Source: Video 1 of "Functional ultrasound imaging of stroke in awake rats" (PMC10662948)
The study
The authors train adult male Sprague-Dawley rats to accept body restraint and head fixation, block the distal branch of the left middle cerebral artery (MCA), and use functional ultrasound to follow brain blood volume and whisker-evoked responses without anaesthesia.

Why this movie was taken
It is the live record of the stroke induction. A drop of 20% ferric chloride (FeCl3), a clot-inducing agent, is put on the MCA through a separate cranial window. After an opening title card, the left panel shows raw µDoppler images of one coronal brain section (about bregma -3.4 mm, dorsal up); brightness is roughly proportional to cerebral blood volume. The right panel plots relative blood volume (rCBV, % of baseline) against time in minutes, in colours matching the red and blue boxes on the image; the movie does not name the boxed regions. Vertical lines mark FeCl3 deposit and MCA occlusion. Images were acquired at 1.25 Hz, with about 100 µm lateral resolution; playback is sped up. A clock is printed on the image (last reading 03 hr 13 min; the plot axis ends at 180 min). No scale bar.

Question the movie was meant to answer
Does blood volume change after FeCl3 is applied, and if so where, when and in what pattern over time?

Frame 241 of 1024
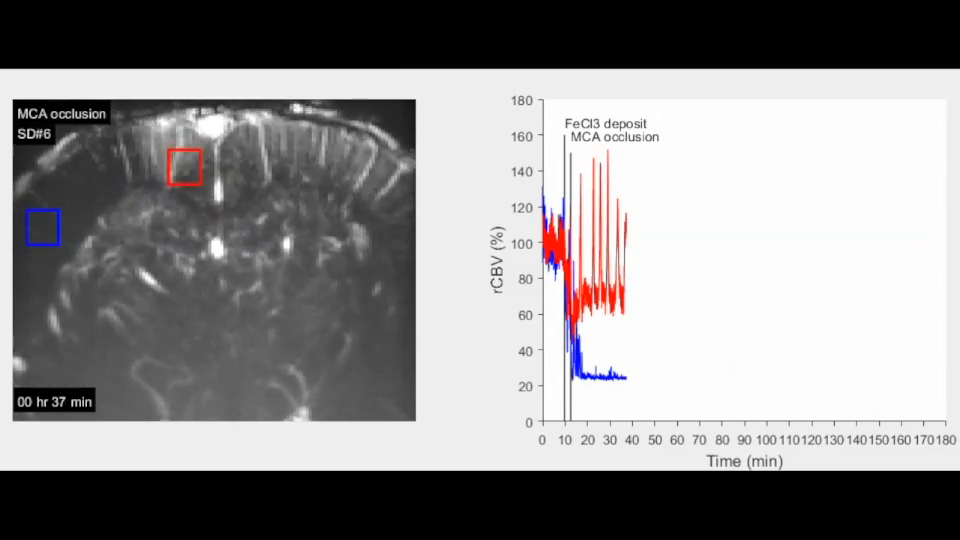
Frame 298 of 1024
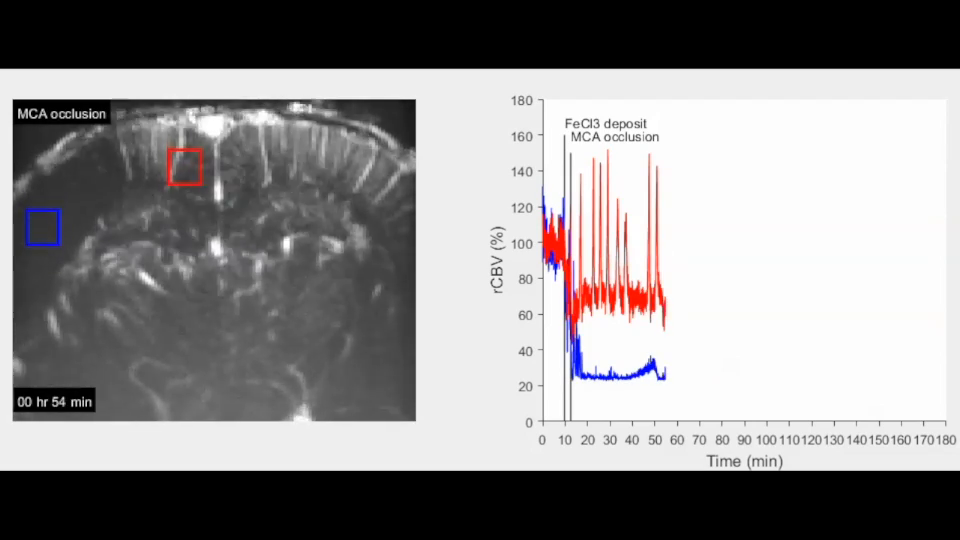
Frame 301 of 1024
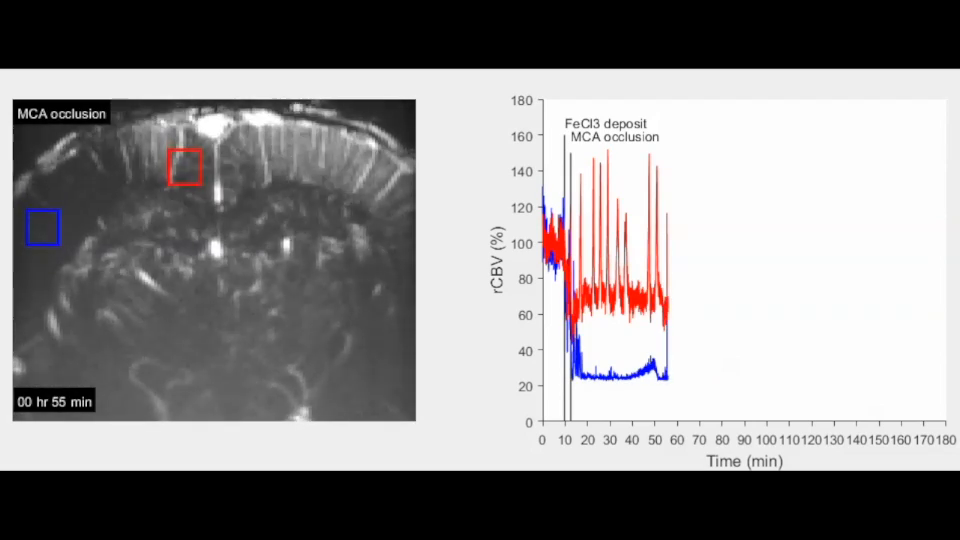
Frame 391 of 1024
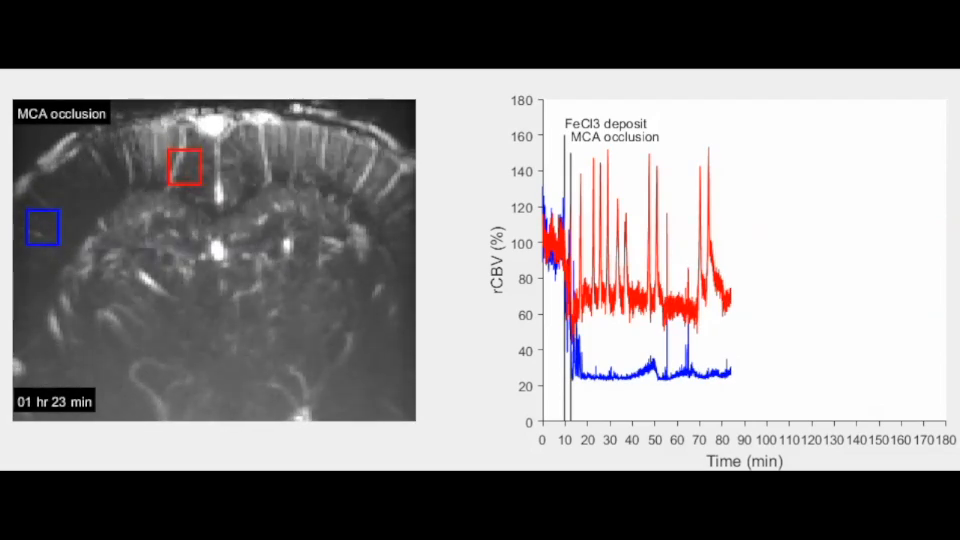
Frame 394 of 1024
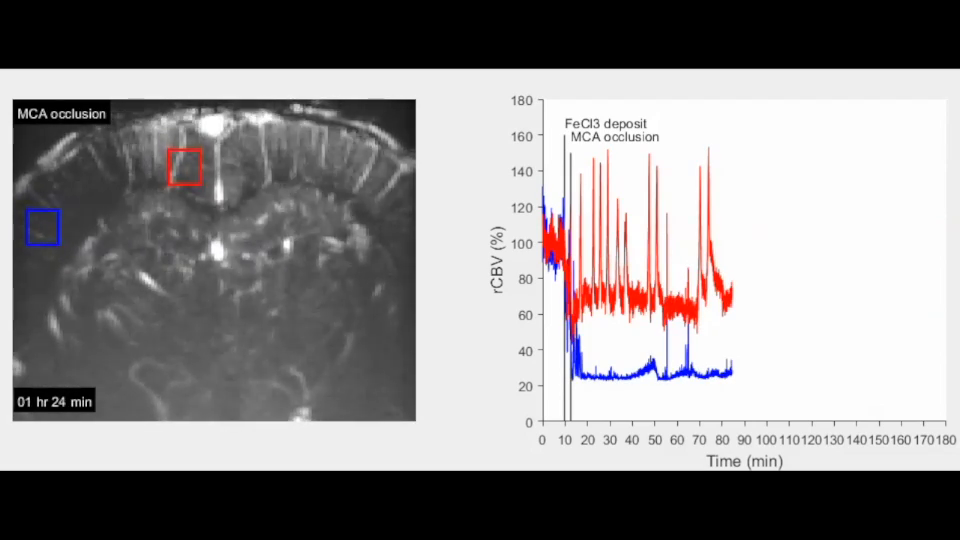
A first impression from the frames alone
Residual blood in the ischemic territory builds slowly and is repeatedly lost when waves resume. Seen: lateral flickers end at about 17 min, as the first medial surge occurs. The creep to about 35% collapses by 51-52 min around the 47/51 min pair. The 28-30% plateau of about 85-112 min, during the longest wave-free interval, falls to 24% around the 115 min surge. A later creep to about 32% slips near 161 min, before the 166 min surge, so that case fits less well. Inference: fill and collapse cycles of collateral or leaked flow, coupled to depolarization. Failing supply could trigger the wave, or the wave could constrict starved vessels. The notes linked only the pairs; the loss at the first wave and the plateau in the long quiet gap extend the pattern.

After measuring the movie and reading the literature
Stroke core's trickle refill is sometimes lost
In one awake rat with a blocked brain artery, a faint trickle of blood slowly returned to the starved cortex and was lost again several times, but only two of the four steep losses fell close to a wave of depolarization, which is no better than chance.

Blocking the middle cerebral artery leaves lateral cortex almost without blood. The first reader saw signal creep up there and vanish when depolarization waves resumed. The creep and loss are real; the tie to waves is not established.

In the plot the lateral box rises from 24-25% to about 29-35% at 49 min and is at the floor by 53; it sits near 27-31% from 89 to 111 min and is at the floor by 117; it peaks near 30% at 160.8 min and slips. Vessel segments appear and vanish in the images at the first two episodes, and control areas do not follow.

The counts are sobering. Two of four steep falls lie within 2.5 min of a wave, when 47% would by chance. Of 17 later waves, 13 met an almost empty box. Of the four that met a filled one, two (50.9 and 114.8 min) were followed by net loss; at 47.6 min the box kept filling, and at 165.7 min it dipped only briefly. Locking tests in the box were negative (p=0.13; p=0.73). The early flicker does end with the first wave, but completion of the clot would explain both.

Nearer the midline the picture is firmer. Pooled over waves, blood volume dips at 3.0-7.5 mm along the arc around the medial surge (uncorrected p 0.003-0.006). This fits the known constrictive response of poorly supplied tissue. Whether the dip leads the surge is unresolved, because the apparent lead is shorter than the image interval for most waves. Near SD#8 one border strip lost signal closer to the previous wave while the core still filled, so core and border do not empty together.

Cause is untested. The 115 min loss begins about 112 min: a wave crossing lateral cortex first, failing supply, or coincidence would all allow this. The 161 min step comes with a dip in healthy cortex, bilateral hippocampal hyperemia and movement, so a change of state is likelier there.

The paper calls the ischemia constant and describes waves as hyperemia. Its Fig. 2 supplement 1 shows uncommented darkening of lateral parietal and S1 trunk/dysgranular rows at late waves, which supports the border dip, not the core cycle. The nearest paper opened, PMC9259535, reports hypoperfusion both after and before depolarization. What remains is a description from one rat, to be tested on the deposited full-rate data of all five.

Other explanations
(1) Falling supply comes first and triggers the wave: 0.2. FOR: gradual decline from about 112 min; the 161 min fall precedes SD#19 by over 4 min. AGAINST: the 50-51 min loss is abrupt and within 1 min of SD#8. Not separable without DC recording.
(2) Chance coincidence of independent slow flow drift with frequent waves: 0.2. FOR: 2 of 4 against 47% expected; box locking p=0.73 and 0.13. AGAINST: penumbral strips are locked.
(3) Systemic or arousal-state change: 0.1 overall, favoured for 161 min. FOR: right cortex dips at 160.5-161 min, both hippocampi are hyperemic, movement follows at 161.4; hippocampal hyperemia in REM sleep is documented by fUS (PMC9705305). AGAINST for fills 1 and 2: the mirror cortex shows no matching creep or loss. Sleep is not proven.
(4) Thrombus instability or distal emboli after FeCl3: 0.07 for slow fills; about 0.5 for the early flicker, since completed occlusion could end the flicker and start the first wave. Untested.
(5) Noise, drift or display artefact: 0.03 for the large fills, because vessel-shaped structures return and vanish. The 24% floor may be largely noise and clutter (inference).

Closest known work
Nearest opened: PMC9259535. In old anaesthetised rats with penumbra-like global ischemia, CBF fell 15-20 s after ischemic SD (spreading ischemia), while hypoperfusion preceded anoxic SD by almost 3 min. Same: loss of flow tied to depolarization, in both orders. Differs: global ischemia, electrodes, one ischemic SD, no slow refill. Left as new: only the description of slow refill and loss over tens of minutes in the ischemic territory of one awake rat; its link to waves is unproven.
PMC10662948 (source, opened): plots it, does not describe it.
PMC10870967 (opened): ultrasound CBV in rat MCA occlusion; passages read do not describe refill-loss cycles.
PMC9705305 (opened): REM-sleep hippocampal hyperemia, relevant to the 161 min rival only.
PMC9903222 (abstract only): inverse hemodynamic response in tissue at risk.
Leads from memory, not found or read: Shin 2006, Strong 2007, von Bornstadt 2015.

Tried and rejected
Propagation speed from loss times along the arc: most fits failed or had errors larger than the expected delay. Blue-line centroid: contaminated by red overlap, replaced by envelopes. SD label detection failed in one row range and found only part of the labels in another, so wave times come from red peaks. Drop across waves in the box by circular shift: not significant, p=0.13; short dips p=0.73. Per-wave counts of border dips were not made; only pooled statistics exist. Video 2 was no use as a control.

